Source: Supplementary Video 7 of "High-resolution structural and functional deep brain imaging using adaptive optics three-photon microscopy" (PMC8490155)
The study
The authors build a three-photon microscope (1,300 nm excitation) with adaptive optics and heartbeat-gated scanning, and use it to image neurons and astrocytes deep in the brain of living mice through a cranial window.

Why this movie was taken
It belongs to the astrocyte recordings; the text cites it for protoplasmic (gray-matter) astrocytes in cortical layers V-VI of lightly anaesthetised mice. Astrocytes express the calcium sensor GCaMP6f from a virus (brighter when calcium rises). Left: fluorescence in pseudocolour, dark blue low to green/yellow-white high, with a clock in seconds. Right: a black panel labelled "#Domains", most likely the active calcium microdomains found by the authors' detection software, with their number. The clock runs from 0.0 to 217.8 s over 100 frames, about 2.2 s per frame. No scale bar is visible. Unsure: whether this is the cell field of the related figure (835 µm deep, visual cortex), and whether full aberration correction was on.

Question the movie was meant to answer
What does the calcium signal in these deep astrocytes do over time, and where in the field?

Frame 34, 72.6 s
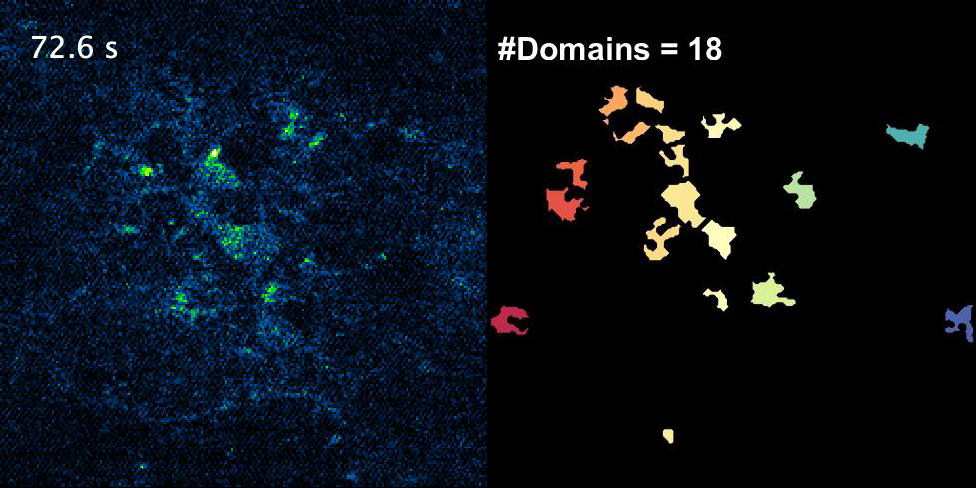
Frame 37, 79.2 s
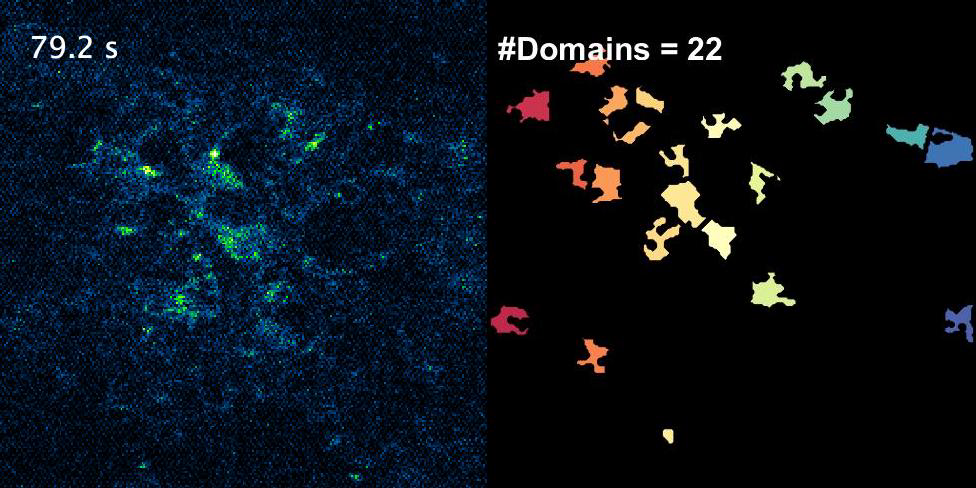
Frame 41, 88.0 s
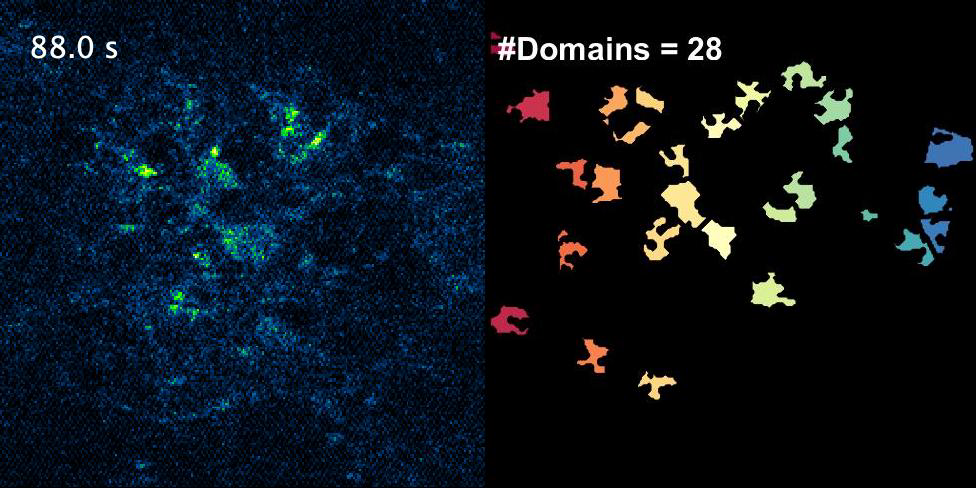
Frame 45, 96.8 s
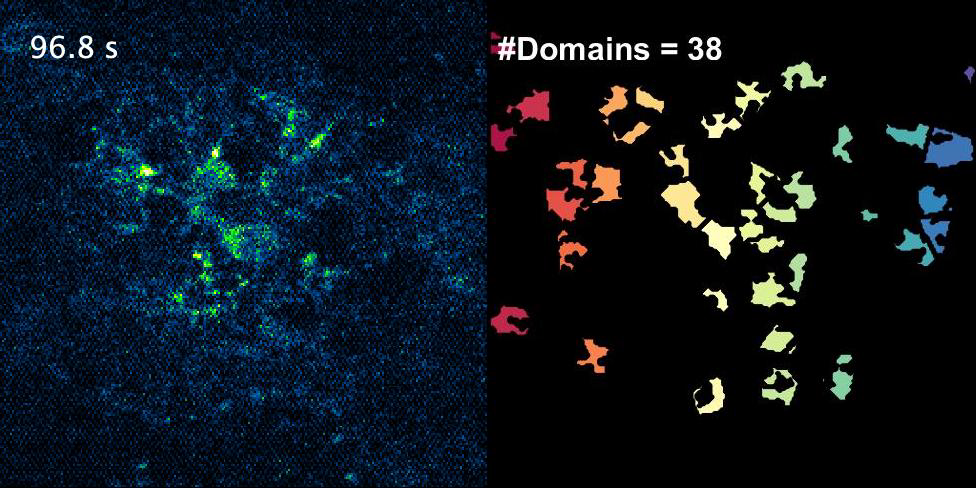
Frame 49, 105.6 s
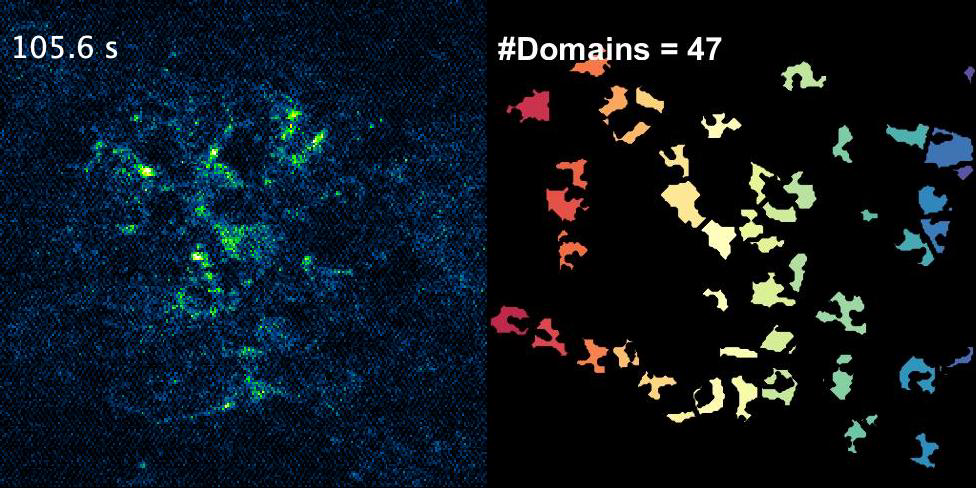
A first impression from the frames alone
One astrocyte's whole arbor rises over minutes while the neighbouring soma dims: slow calcium plateau or focal drift. Seen: the second soma's branches are barely visible at 0.0 s. They emerge from about 72-97 s and remain an extensive, almost steady arbor at 217.8 s, while the first soma's body fades to little more than a compact spot at its tip. The dark gaps keep their places. Inference: a minutes-long, cell-wide calcium plateau beneath the faster microdomain events is plausible. It would matter because event detectors based on short baselines ignore it. Opposite trends in neighbouring somata are also what slight axial drift would produce, and bleaching could add to the first soma's decline.

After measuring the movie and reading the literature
Deep astrocyte slowly brightens; neighbour only slightly dims
In one three-and-a-half-minute recording, a deep-cortex astrocyte and its branches roughly doubled in calcium-sensor brightness, while the cell body beside it faded by less than two bright specks in the same field did and so mostly looked dark by contrast.

Two tests this claim needs could not be run: no inert co-label or z-stack of this field exists in the files, and I had no defocus control to say how small an axial drift my checks would catch. The conclusion is therefore a weighing, from one recording.

The movie shows protoplasmic astrocytes in layer 6 of a lightly anaesthetised mouse, the field of Fig. 3c. The slow rise is there. One of three somata gains 1.6-fold, its main process 1.9-fold and the north-east branches 2.2-fold; all four arbor patches rise. The same branches are dimly present at the start. The gain map follows branched territory and spares dark gaps and background. It is not a single step: tiles reach half-rise between about 50 and 160 s, reproducibly in odd and even frames. A third soma mainly flares.

The first soma's fading is largely contrast. It loses 6% in summed colour, 18% in the more linear green channel, against 26-28% for two bright puncta; its tip holds. The process beside it nearly doubles, so their ratio falls from 1.78 to 0.94. It shows no slow fluctuation above noise. Bleaching is the simplest account, not a proven one, since the tip does not fall.

Against drift: staggered onsets, reversible flares, stable tip and large gap. For some drift: five patches correlate only 0.72-0.81 between early and late, the second soma's outline grows 18%, the dark area by the right vessel 14%, and puncta dim. Uneven brightening could produce the shape changes too. I put calcium as the main cause at 0.75 and drift at 0.15.

A sustained rise recurs in one of three other time-lapse astrocyte movies: in Video 10 a soma triples and stays high for over a minute while puncta hold or fall, although background there also doubles. In Video 8 a soma falls; Video 9 shows only a modest unsteady change. What starts the rise, laser, arousal or nothing external, is untested; the authors warn of photoactivation.

The paper plots microdomain traces and a raster containing some of the long activity but no whole-arbor trace. Its domain count ends at zero with the arbor near twice its starting level. Minutes-long plateaus in astrocyte somata of anaesthetised rats were described in 2004. What is left as new is the view through one deep cell's branches: modest interest.

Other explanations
1. Axial drift as main cause: about 0.15. For: puncta dim, soma 1 dims, soma 2 outline +18%, right-vessel dark area +14%, early-late correlation 0.72-0.81 in five patches, translation-only registration. Against: tip and NE gap area hold, staggered onsets, reversible flares. A small contribution is not excluded.
2. Bleaching or other slow decay, for soma 1 only: about 0.6. For: both puncta and the left background fall early too, and puncta more than soma 1; no fluctuation above noise. Against: the tip does not fall (partly saturated); the paper reports under 10% bleaching in 1,750 frames for GFP. Alternative: a small calcium fall, or slight defocus.
3. Laser- or heat-evoked calcium as trigger of the rise (a cause, not an alternative): about 0.3, untested. For: signal and domain area build after recording starts; 14 mW; authors warn of photoactivation. Against: Video 8 soma falls under continued scanning, though powers and optics differ.
4. Anaesthesia or arousal change as trigger: about 0.3, untested.
5. Display rescaling or global gain: under 0.03 here; background stays flat.

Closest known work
Nearest, opened: PMC387267 (Hirase 2004). Two-photon Fluo-4 in anaesthetised rat cortex defines calcium 'plateau' events (over 20% for over 50 s); 52% of astrocytes had one in 10 min, mean 160 s. Same: minutes-long elevation under anaesthesia. Different: somata only, superficial layers, juvenile rat. Left as new: the rise seen through the branches of one layer-6 cell, with patch-by-patch timing; its full duration is unknown because the recording ends first.
PMC7068654 (King 2020, passages): resting calcium sets the size of astrocyte events, slices and in vivo; no minutes-long whole-arbor rise in the passages read.
PMC2424136 (passages): processes within an L2/3 astrocyte synchronous, L1 independent; surges unrelated to EEG state. No plateau in the passages read.
PMC12102176 (passages): three-photon astrocyte calcium in mPFC; no slow plateau in the passages read.
PMC5524333 (abstract only): global elevations of several seconds, awake mice.
Searches for laser-evoked astrocyte hyperactivity returned no directly matching open paper; absence there is not evidence that none exists.

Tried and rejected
Rejected: global gain (background flat); large lateral drift; strong dimming of soma 1; a universal laser build-up (Video 8 soma falls). Withdrawn on re-check: that branches lead and the soma comes last (soma 2 tiles fall within the spread of onsets); that at least two astrocytes show the sustained rise (soma 3 mainly flares). Unusable: threshold outline of the middle gap (405 to 948 px), because its edge brightens. A first registration run failed on a library argument and was redone.

